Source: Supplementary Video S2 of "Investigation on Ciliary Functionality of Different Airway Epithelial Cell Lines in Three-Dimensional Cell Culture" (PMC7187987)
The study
The authors grow human airway epithelial cell lines or primary airway epithelial cells together with fibroblasts as 3D tissue models under airlift, on a decellularized pig intestinal scaffold or on transwell inserts, and examine their morphology and any kinocilia (motile-type cilia).

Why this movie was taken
It belongs to the functional analysis of cilia. From its place in the text it shows MucilAir, a commercial reference model of primary human bronchial epithelial cells and fibroblasts on a transwell insert; the file's own caption does not say so. The apical surface is filmed with the model pinned in a dish, submerged in culture medium at 37 °C. It is a single greyscale, label-free view through a 20x or 40x water immersion objective (which one is not stated). No treatment is mentioned. Recordings were made at 100 images per second; the playback rate of this 101-frame clip is not stated. No clock or scale bar.

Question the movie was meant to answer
Is there ciliary movement on the surface of this model, how widespread is it, and does it have any consistent direction?

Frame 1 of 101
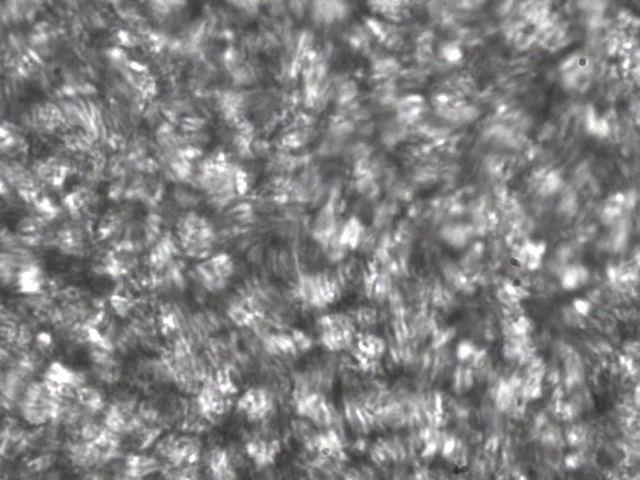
This is the apical face of a reconstituted human bronchial epithelium, seen from above. In airway epithelium generally, multiciliated cells each carry a couple of hundred motile cilia, set among mucus-secreting cells and above basal cells; the fibroblasts of this model support the epithelium and are not visible here. Inside each cilium, dynein motors burn ATP to slide the microtubule doublets of a 9+2 axoneme, and anchoring of the doublets turns sliding into bending. In another study, untreated MucilAir at 37 °C averaged 15 to 28 beats per second depending on culture day [PMC9962067], and neighbouring cilia can couple through the fluid into travelling waves. Mucus clearance also requires cells to align their basal bodies, so that the power strokes point the same way.

The surface looks well differentiated: fine, parallel striations, probably bundles of cilia seen obliquely, recur in many patches across the epithelium, between bright, grainy patches that could be cell tops or cilia seen closer to end-on. With no label, refraction alone makes this contrast, so cell types and borders cannot be assigned firmly. The striations run differently from patch to patch, which hints at local rather than tissue-wide alignment, although a cilium's lean at one instant does not give its stroke direction. One frame cannot show beating; at the rates above, sampling every 10 ms would catch only about four to seven postures per beat.

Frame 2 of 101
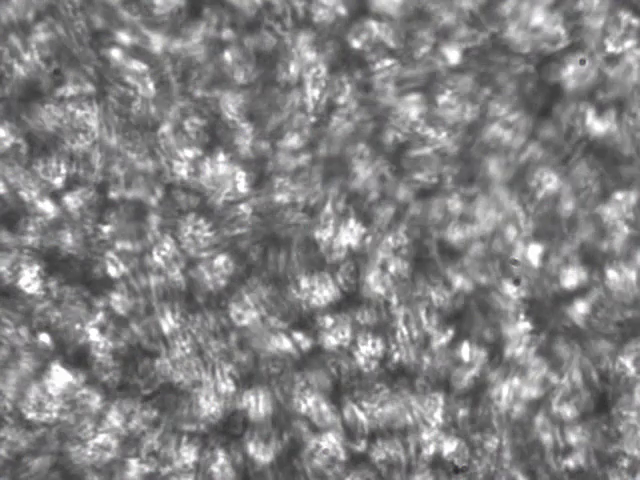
The cilia are moving over much of this epithelium, while the tissue beneath them holds still. Between these two frames the fine striations rearrange in most patches, yet many of the brightest spots keep their place, so drift of the whole model cannot explain the change. On the left, a fan of parallel striations gives way to a grainy, dotted texture. Those cilia probably swung from lying obliquely to standing nearer upright, where they are seen closer to end-on.

Such a large change in one step fits dynein-driven bending: a cilium several micrometres long can sweep a good part of its arc in 10 ms, especially during the fast power stroke. That interval holds only if the clip keeps every recorded frame. Patches change differently, which suggests that they are at different phases. Two frames show displacement, but rhythm and stroke direction need a return to the starting posture.

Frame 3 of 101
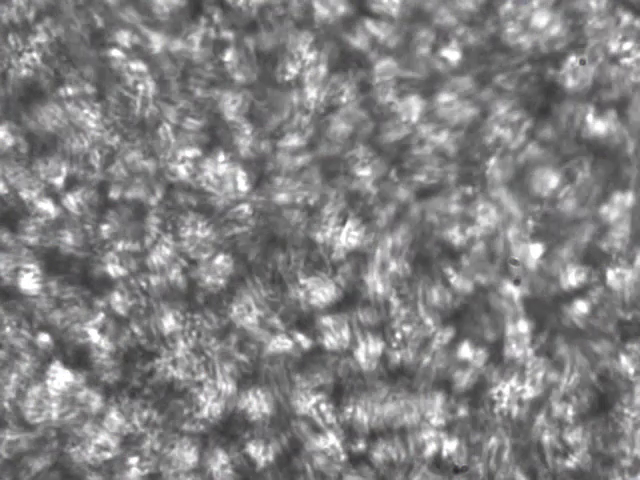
The cilia keep moving, and this step shows that the bright, grainy patches are at least partly made by them. On the right, one such patch loses its grain and becomes a smooth, rounded glow, while curved strands appear beside it. A cell surface would hardly remodel that much between successive frames. More likely, a ciliary tuft swung across or away from it, changing how light refracts on its way through; a mucus strand carried by the cilia could also give the curved shapes. Several compact bright spots nearby hold their place, so the epithelium underneath is still stationary.

Patches remain out of step. Near the centre, a grainy area draws out into long parallel striations, probably cilia lying over together, while striations lower on the left break up into dots. Neighbouring cilia within a patch thus seem to move together, but no patch has clearly completed a cycle, so beat frequency and stroke direction stay open.

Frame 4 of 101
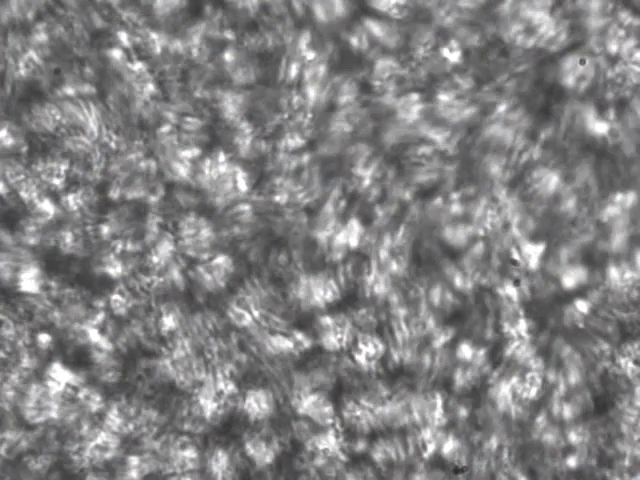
The cilia are bending back and forth: across much of the surface, frame 4 restores postures last held in frame 1 and not in the two frames between. In the upper left, a grainy patch opens again into a curved fan of parallel striations, and lower on the left the dotted area regains long oblique ones, as expected if cilia there lie over together. The match with frame 1 is partial, so the cilia do not retrace their path exactly or are caught at a slightly different phase. A return after three frames could be one whole beat, but one recurrence does not establish a period, since cilia can pass through a similar lean in both the power and recovery strokes.

On the right, the smooth glow becomes finely streaked and the curved strands vanish. That favours moving cilia over a lingering mucus strand, though a strand could have left focus. A bright spot nearby spreads into a star shape without leaving its place, probably because cilia above it redirect its light. Patches still differ in orientation, with no common direction.

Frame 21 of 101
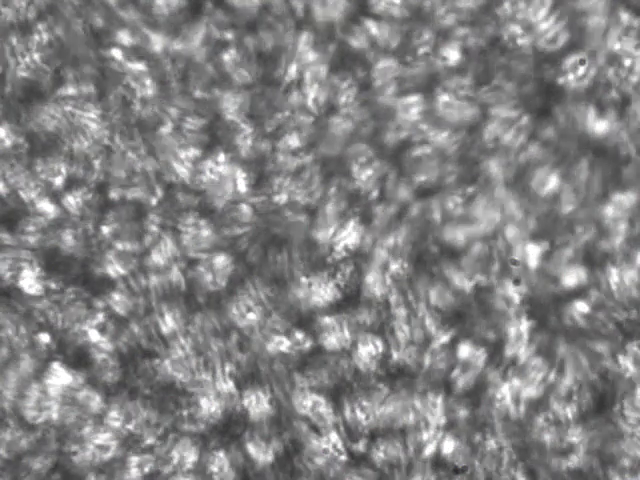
The cilia beat rhythmically across most of the epithelium, and the pattern of patches is unchanged. Tufts recover a similar posture about every three frames: the fan at upper left and the strands on the right look much the same in frames 18 and 21, but not in the frame just before 21. Such recurrence favours rhythmic dynein-driven bending over a passing mucus strand, while bright spots that stay put show that the cells beneath have neither drifted nor contracted. The rhythm is not clockwork: the resemblance fades within three or four cycles, and the glow on the right, smooth in frames 3 and 21, differs in detail between them.

At 100 images per second, three frames per cycle would mean about 30 to 33 beats per second, a little above the fastest average found for untreated MucilAir elsewhere, 28 ± 3 Hz [PMC9962067]. A companion recording (Video S3) repeats roughly every 2.2 to 2.4 frames, which would need an implausible 42 to 46 beats per second, so if both were exported alike the clip probably omits recorded frames. Three samples per beat are too few to separate power from recovery strokes, and sparse sampling could also disguise the true period.

Striations still run differently between patches. No texture is visibly carried along, so neither common stroke direction nor net transport is shown.

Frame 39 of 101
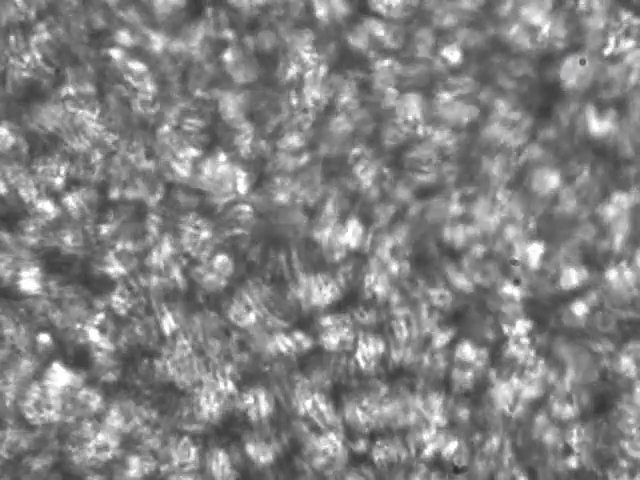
The epithelium keeps up the same beating, with no patch having visibly stopped, joined in or turned its striations to a new direction. Near the right edge, one rounded, smooth patch gains a bright flank, turns lumpy and is smooth again between frames 36 and 39, as its own cilia change posture or a neighbouring tuft sweeps through the light path above it. Striated patches near the centre recover their pattern over the same interval, so cells in separate patches share a similar rhythm. Similar temperature and ATP supply could explain that, as could coupling through the fluid, so a shared period does not by itself show a travelling wave.

Frame 39 no longer resembles frame 21, although 18 frames would be six cycles of three; the period is therefore only roughly three frames, or successive beats vary enough for tufts to lose their phase.

The small dark specks lie at the same places over a different surface in Video S3, so they are dirt in the optics and report neither flow nor tissue stability. Beating is widespread and sustained, but common direction and transport remain unproven.

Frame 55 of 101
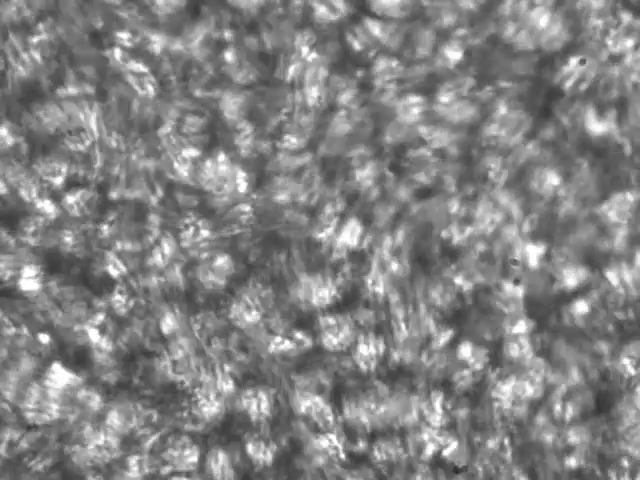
The epithelium is still beating as before: over these 16 frames the ciliated patches keep their places, and none has stopped or started. Tufts again return to a similar posture after about three frames, so their dyneins are still being supplied with ATP. Frame 55 differs from frame 39 mostly in beat phase. On the left, a fan of striations is drawn out where the cilia were grainy a frame before, and it was drawn out in much the same way three frames earlier.

The rounded, smooth patch near the right edge now carries oblique parallel stripes. That fits a ciliated cell alternating between postures of its own cilia better than a neighbour's tuft sweeping past; the smooth phase could be cilia leaving focus or blurring during a fast stroke.

Below the centre, several adjacent patches share a similar striation axis, while patches elsewhere differ. Agreement is clear between neighbours and fades over about four tuft widths. That suggests local alignment, but an axis cannot show which way the power stroke points.

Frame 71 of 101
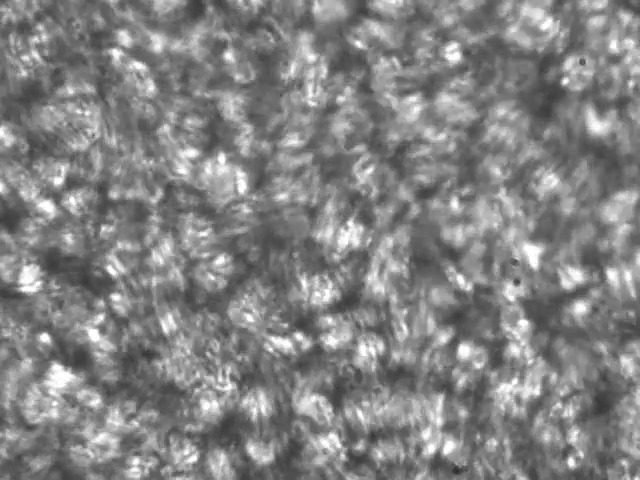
The epithelium is still in the same steady state: ciliated patches keep their positions and striation axes, and none has visibly stopped or begun beating. The tuft near the right edge, striped in frame 55, is now a ring of grains, as it was three frames earlier, so its cilia are probably alternating between oblique and more end-on views.

Two compact bright spots nearby change outline with the same three-frame rhythm without shifting; their shapes in frames 68 and 71 match closely. That strengthens the idea that cilia above still cells redirect their light. They do not recover their frame 55 shapes here, so the beat is repeated closely from one cycle to the next but not held in phase over 15 frames or so. Sparse sampling still hides the true beat rate.

Some dark areas between tufts show little striation, but most of them flicker with the same rhythm, only more weakly. Cilia therefore probably sweep over them or lie out of focus there, and they cannot be taken for non-ciliated cells. No transport or shared stroke direction is visible.

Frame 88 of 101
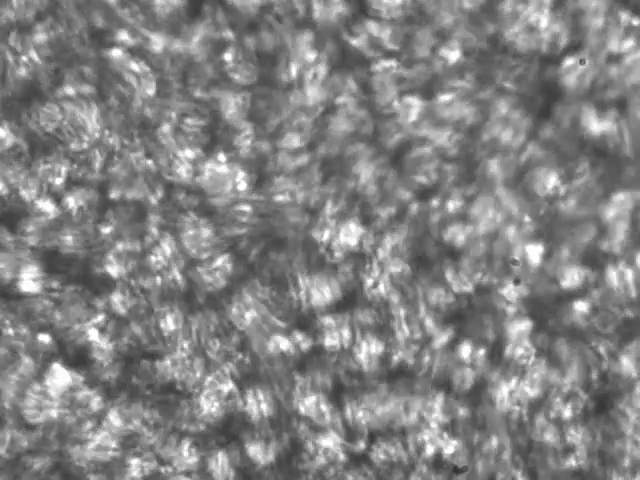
The epithelium remains in steady beating: after 17 more frames the ciliated patches keep their places and striation axes, and none has visibly fallen silent or been recruited. The tuft near the right edge is a rounded, mostly smooth patch again, roughly as it was three frames earlier, after passing through a grainy posture one frame ago. It does not repeat exactly, so successive beats vary somewhat or are sampled at slightly different phases. Sparse sampling still leaves the true rate unknown.

Up and to the left of the compact bright spots on the right, a pale, curved strand is present in frames 85, 86 and 88 but breaks up in frame 87, and its surroundings in frame 88 closely match frame 85. It is probably a bundle of cilia bending together; a tethered mucus thread rocked by them would look similar. Either way it is not carried off, so the cilia are visibly active here without demonstrating net transport or a shared stroke direction.

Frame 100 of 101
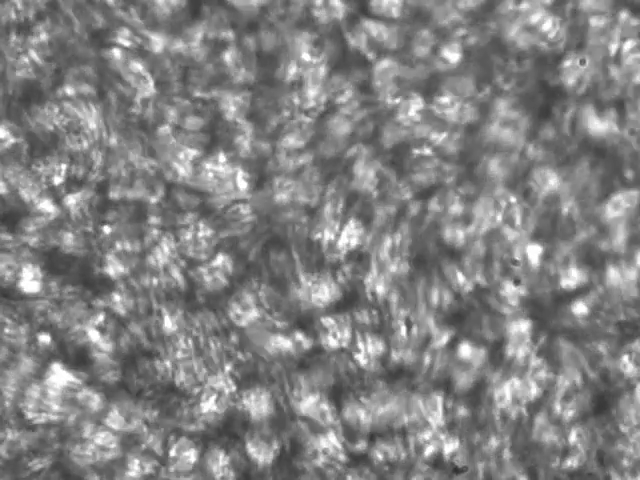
The epithelium ends the clip as it began, with cilia beating over most of the surface and no patch visibly stopping or starting. Below and left of centre, one patch holds long striations through frames 98 and 99 and is dotted again in frame 100, as it was in frame 97. Its cilia probably alternate between lying over and standing nearer upright, but three samples per beat cannot show which posture belongs to the power stroke.

The pale strand on the right, back in frames 98 and 99, now breaks into bright grains and a small loop. This favours a bundle of cilia tilting toward an end-on view over a tethered mucus thread, which should stay continuous.

Frame 97 resembles frame 88 there, nine frames earlier, so these cilia held a period close to three frames for about three cycles, longer than most tufts stay in phase. The movie therefore shows widespread, sustained beating with some local alignment, but neither a common stroke direction nor transport.

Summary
Multiciliated cells in this airway epithelium beat throughout the clip. In each cilium, ATP-driven dynein slides microtubule doublets and the axoneme turns that sliding into bending; this mechanism is known from other work. Here tufts are already changing between frames 1 and 3, alternating between striated, smooth and grainy appearances, probably as cilia lie over, blur or leave focus, and stand nearer upright. The tissue beneath stays put: its average pattern shifts by less than one hundredth of a tuft's width.

Similar postures recur about every 3 to 3.5 frames through frame 100, and no patch visibly starts or stops. The resemblance fades within three or four cycles, so tufts repeat one beat closely but do not hold phase. If all frames recorded at 100 per second were kept, the clip lasts about 1 second and the usual rhythm is about 30–33 Hz, slightly above the fastest mean reported for untreated MucilAir, 28 ± 3 Hz [PMC9962067]. The companion Video S3 would then need 42–46 Hz, which is implausible, so frames were probably omitted from both and the true rate is unknown. A similar look twice per beat is an unlikely explanation over most of the surface: postures match better after three frames than after six or seven, and nothing stands out at half the rhythm.

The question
The movie answers this partly. Ciliary movement is clearly present: patches change posture between frames 1 and 3, and recover similar postures between frames 1 and 4, 18 and 21, and 85 and 88. It is widespread: about 86–91% of small areas across the field show the three-frame rhythm, against 0–3% in Video S1 by the same test. That is the area over which cilia move, not the share of ciliated cells, which needs cell borders or a label.

Consistent direction is not shown. Neighbouring patches share a striation axis, most clearly below the centre, but agreement fades over about four tuft widths. An axis does not give the power-stroke direction, and about three samples per apparent cycle cannot separate the strokes. No common travel direction of the flicker was found. No texture is carried across the field, but flow of clear medium would be invisible, so transport is not excluded.

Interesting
First, most patches flicker with a similar period, but not all. A few small areas, beside the brightest cluster left of and above the centre and at the left edge, repeat about every five to six frames. Periods agree best between adjacent areas within one to two tuft widths. Similar temperature and ATP supply could set similar rates, with fluid coupling acting locally at most. I am fairly sure of the similar period and of the exceptions, unsure of coupling. Full-rate recording with phase maps, repeated in more viscous medium, would test for coupling and show whether the exceptions beat slower or only look slower through sparse sampling.

Second, striation axes agree locally but vary across the epithelium (frames 1, 55). In other MucilAir cultures, patches of 5–15 cells shared a beat direction, with no large-scale transport, three days after mucus was washed out [PMC7242329], while most mature ones rotate their mucus across the whole insert [PMC5799192]. This field could be local domains or a piece of a swirl. Confidence is low to moderate, since cilia are seen at unknown tilt. Mapping basal-foot direction by electron microscopy and tracking beads over the whole insert would test it.

Third, some dark areas show little striation (frame 71), yet most of them flicker weakly with the same rhythm. They are probably swept by neighbouring cilia or out of focus rather than bare, but secretory cells could lie beneath; confidence is low. A focus series followed by staining the same field for acetylated tubulin and MUC5AC would distinguish these.

